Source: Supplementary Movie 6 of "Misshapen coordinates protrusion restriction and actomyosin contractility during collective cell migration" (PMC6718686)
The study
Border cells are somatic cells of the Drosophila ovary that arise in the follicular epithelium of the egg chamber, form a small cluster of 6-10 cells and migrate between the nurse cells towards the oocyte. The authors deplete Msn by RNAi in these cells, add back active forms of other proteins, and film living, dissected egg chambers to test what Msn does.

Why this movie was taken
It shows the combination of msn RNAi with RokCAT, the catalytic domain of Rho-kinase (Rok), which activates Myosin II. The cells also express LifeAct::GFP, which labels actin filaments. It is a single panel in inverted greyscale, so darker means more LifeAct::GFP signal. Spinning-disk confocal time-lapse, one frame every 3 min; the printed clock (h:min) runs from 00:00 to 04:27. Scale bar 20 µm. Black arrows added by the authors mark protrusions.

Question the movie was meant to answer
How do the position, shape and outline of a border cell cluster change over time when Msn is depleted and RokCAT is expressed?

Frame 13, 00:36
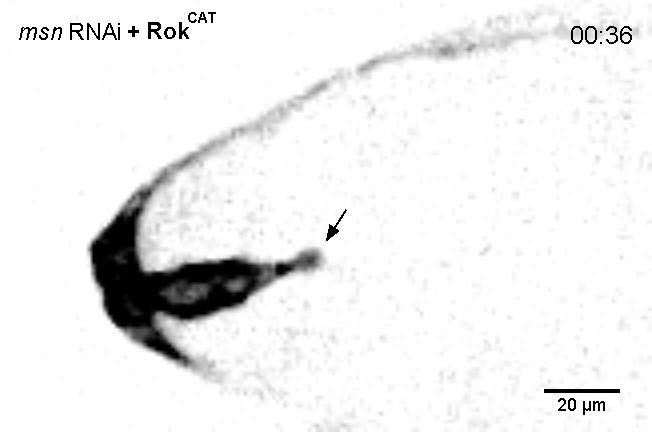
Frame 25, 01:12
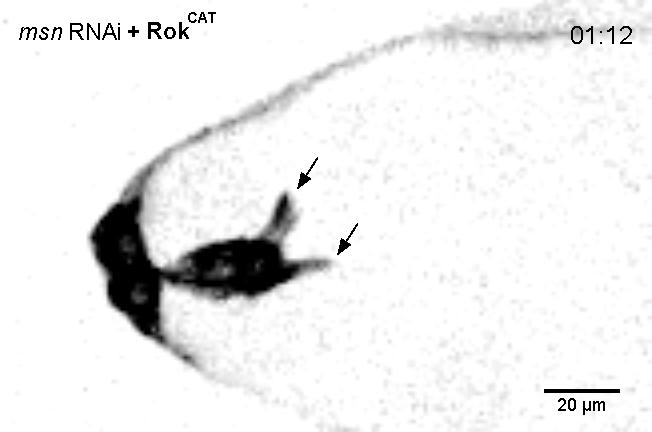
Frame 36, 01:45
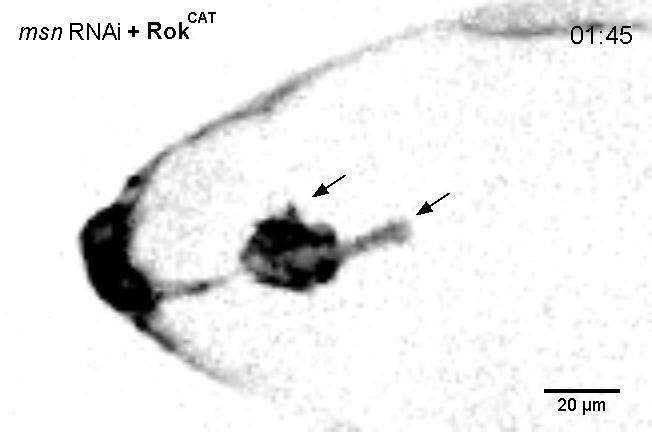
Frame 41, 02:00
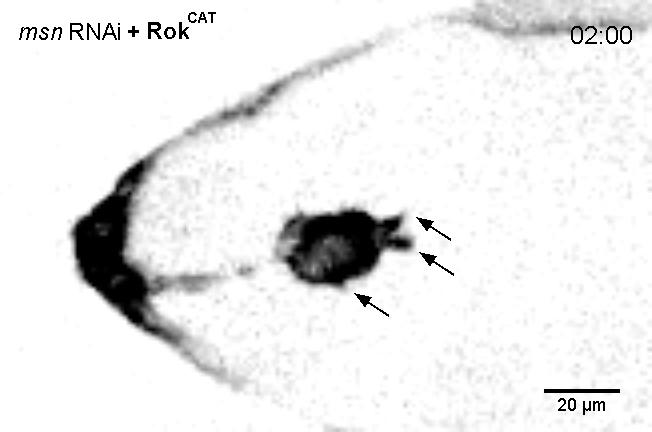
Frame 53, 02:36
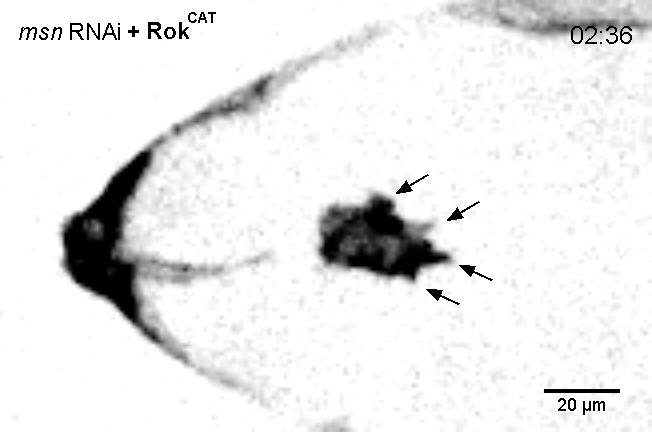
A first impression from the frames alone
Flank protrusions keep arising at nearly the same place in the tissue while the cluster moves past it. Seen in frames: same-side protrusions at 00:51, 01:06, 01:12-01:15, 01:30, 01:39, 01:45 and 01:54 stand within roughly 5-8 µm of each other along the egg chamber axis (rough reading from the contact sheets). Meanwhile the body advances, so the site lies at the front shoulder of the cluster at first and on its flank or rear shoulder later. Established: nurse cell geometry and the spaces where several nurse cells meet influence where border cells go. Inference: a fixed opening between nurse cells may trigger or permit protrusion in whichever border cell faces it. Some 'lost restriction' would then be cells answering the local terrain when Msn is absent, rather than random protrusion. The notes treat these as separate side protrusions and do not consider a shared site.

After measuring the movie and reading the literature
Side protrusions stay put while cells pass
In one film of a migrating fly ovary cell cluster, five bouts of side protrusions on one flank over about an hour appeared within about 9 µm of each other in the tissue while the cluster moved about 27 µm, but coincidences this good also turn up often when the film's own protrusion positions are shuffled in time, and the cause cannot be seen.

In this movie a border cell cluster depleted of Msn and expressing RokCAT detaches and travels between nurse cells. The first reader noticed that side protrusions on one flank stand at nearly one place in the tissue while the cluster passes.

The tests that matter most come first. Whether the coincidence is unusual was tested and not shown: when the movie's own cluster-frame offsets are shifted in time, an equally stationary window appears in 21 of 80 shifts for the authors' upper arrows and 93 of 154 for the upper outline. These nulls contain the episode and have low power. Whether a nurse cell junction lies at the site cannot be tested, because no nurse cell membrane is labelled. Whether it repeats is unanswered: 0 of 2 analysed movies show it and neither has a cluster that both moves freely and protrudes from its flank.

Seen. One cluster, one of its two flanks, five bouts between frames 18 and 39, with two clear gaps (frames 20-21 and 27-28). The five bout means scatter by 2.2 µm in the tissue and 7.7 µm in the cluster; the authors' arrow tips give 2.6 and 7.8 µm. In frames with a protrusion the apex advances 4 µm/h against 28 µm/h for the cluster, with a range of 8.7 µm for 27 µm of travel. Keeping every frame weakens the contrast to 5.8 against 6.9 µm. Drift does not explain it: distant nurse cell background moves 0.5 µm or less, although the anterior pole slips about 7 µm. The lower flank has no such site, and after frame 41 the rear upper corner moves on with the cluster.

Untested. Three causes remain close: chance in a flank that protrudes often, one lateral cell keeping its grip while the rest advances, and a gap between nurse cells that admits protrusions. From frame 29 the feature is nearly continuous, which suits the second; reappearance after two gaps suits the third.

Literature. The source paper plots protrusion number, length, angle, velocity and curvature around the cluster, not in tissue coordinates (text 12, 14, 31). It shows frequent side deformation with RokCAT. The nearest paper I opened, PMC5382290, already describes protrusions squeezing between nurse cells, and rotation; Dai et al. on tissue topography could not be opened. What is left is a measured description of one episode. Several freely moving clusters with nurse cell membranes marked would decide.

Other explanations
(3) About 25%: the reader's terrain reading, a fixed nurse cell gap that permits protrusion in whichever cell faces it. For: reappearance close to the same place after 2 gaps; the site lies behind the edge of a dim nurse cell patch; border cell protrusions are known to squeeze between nurse cells. Against: the scan nulls, no site on the lower flank, about 5 µm forward drift. The test it needs, a nurse cell membrane at the site, cannot be run: there is no such marker.
(4) About 8%: rotation of the cluster against the nurse cells. For: rotating modes are documented. Against: the lower flank apex moves at cluster speed, not faster as simple rolling predicts.
(5) About 2%: drift, arrow or saturation artefact. Arrows masked, distant background stable, no duplicated frames.

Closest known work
Nearest opened: PMC5382290, 3D analysis of border cells. Same: external protrusions often contact two or more nurse cells, 'squeezing in between the interface of nurse cells'; rotation and neighbour exchange occur. Left as new: only the description of successive flank protrusions within about 9 µm of one tissue position in one cluster; that a site causes them is untested.
PMC13128136 (opened): phase-field model citing tissue topography guidance and lateral and rearward protrusions; no flank site.
PMC6718686 (source, opened): same data, cluster-centred analysis.
PMC8103818 (Dai et al. 2020, tissue topography steers border cells): not in the open collection, so whether it shows recurring side protrusions was not checked. PMC9725179 and PMC4839456 could not be opened. PMC11519390 opened, no match for the terms.

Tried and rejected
Unusualness against whole-movie scan nulls: not shown. A general staircase with further fixed sites (x about 200, 397, 490 px): three of four upper-flank lags not significant. Lower flank site: none; its p = 0.02 at 9 min was the only low value of four. Stage drift: excluded by background patches. Prominence peak finding missed low bumps and was replaced by contour apex and arrows. Nurse cell junction from time-averaged background: not visible. Movie 2 as replicate: not a test.

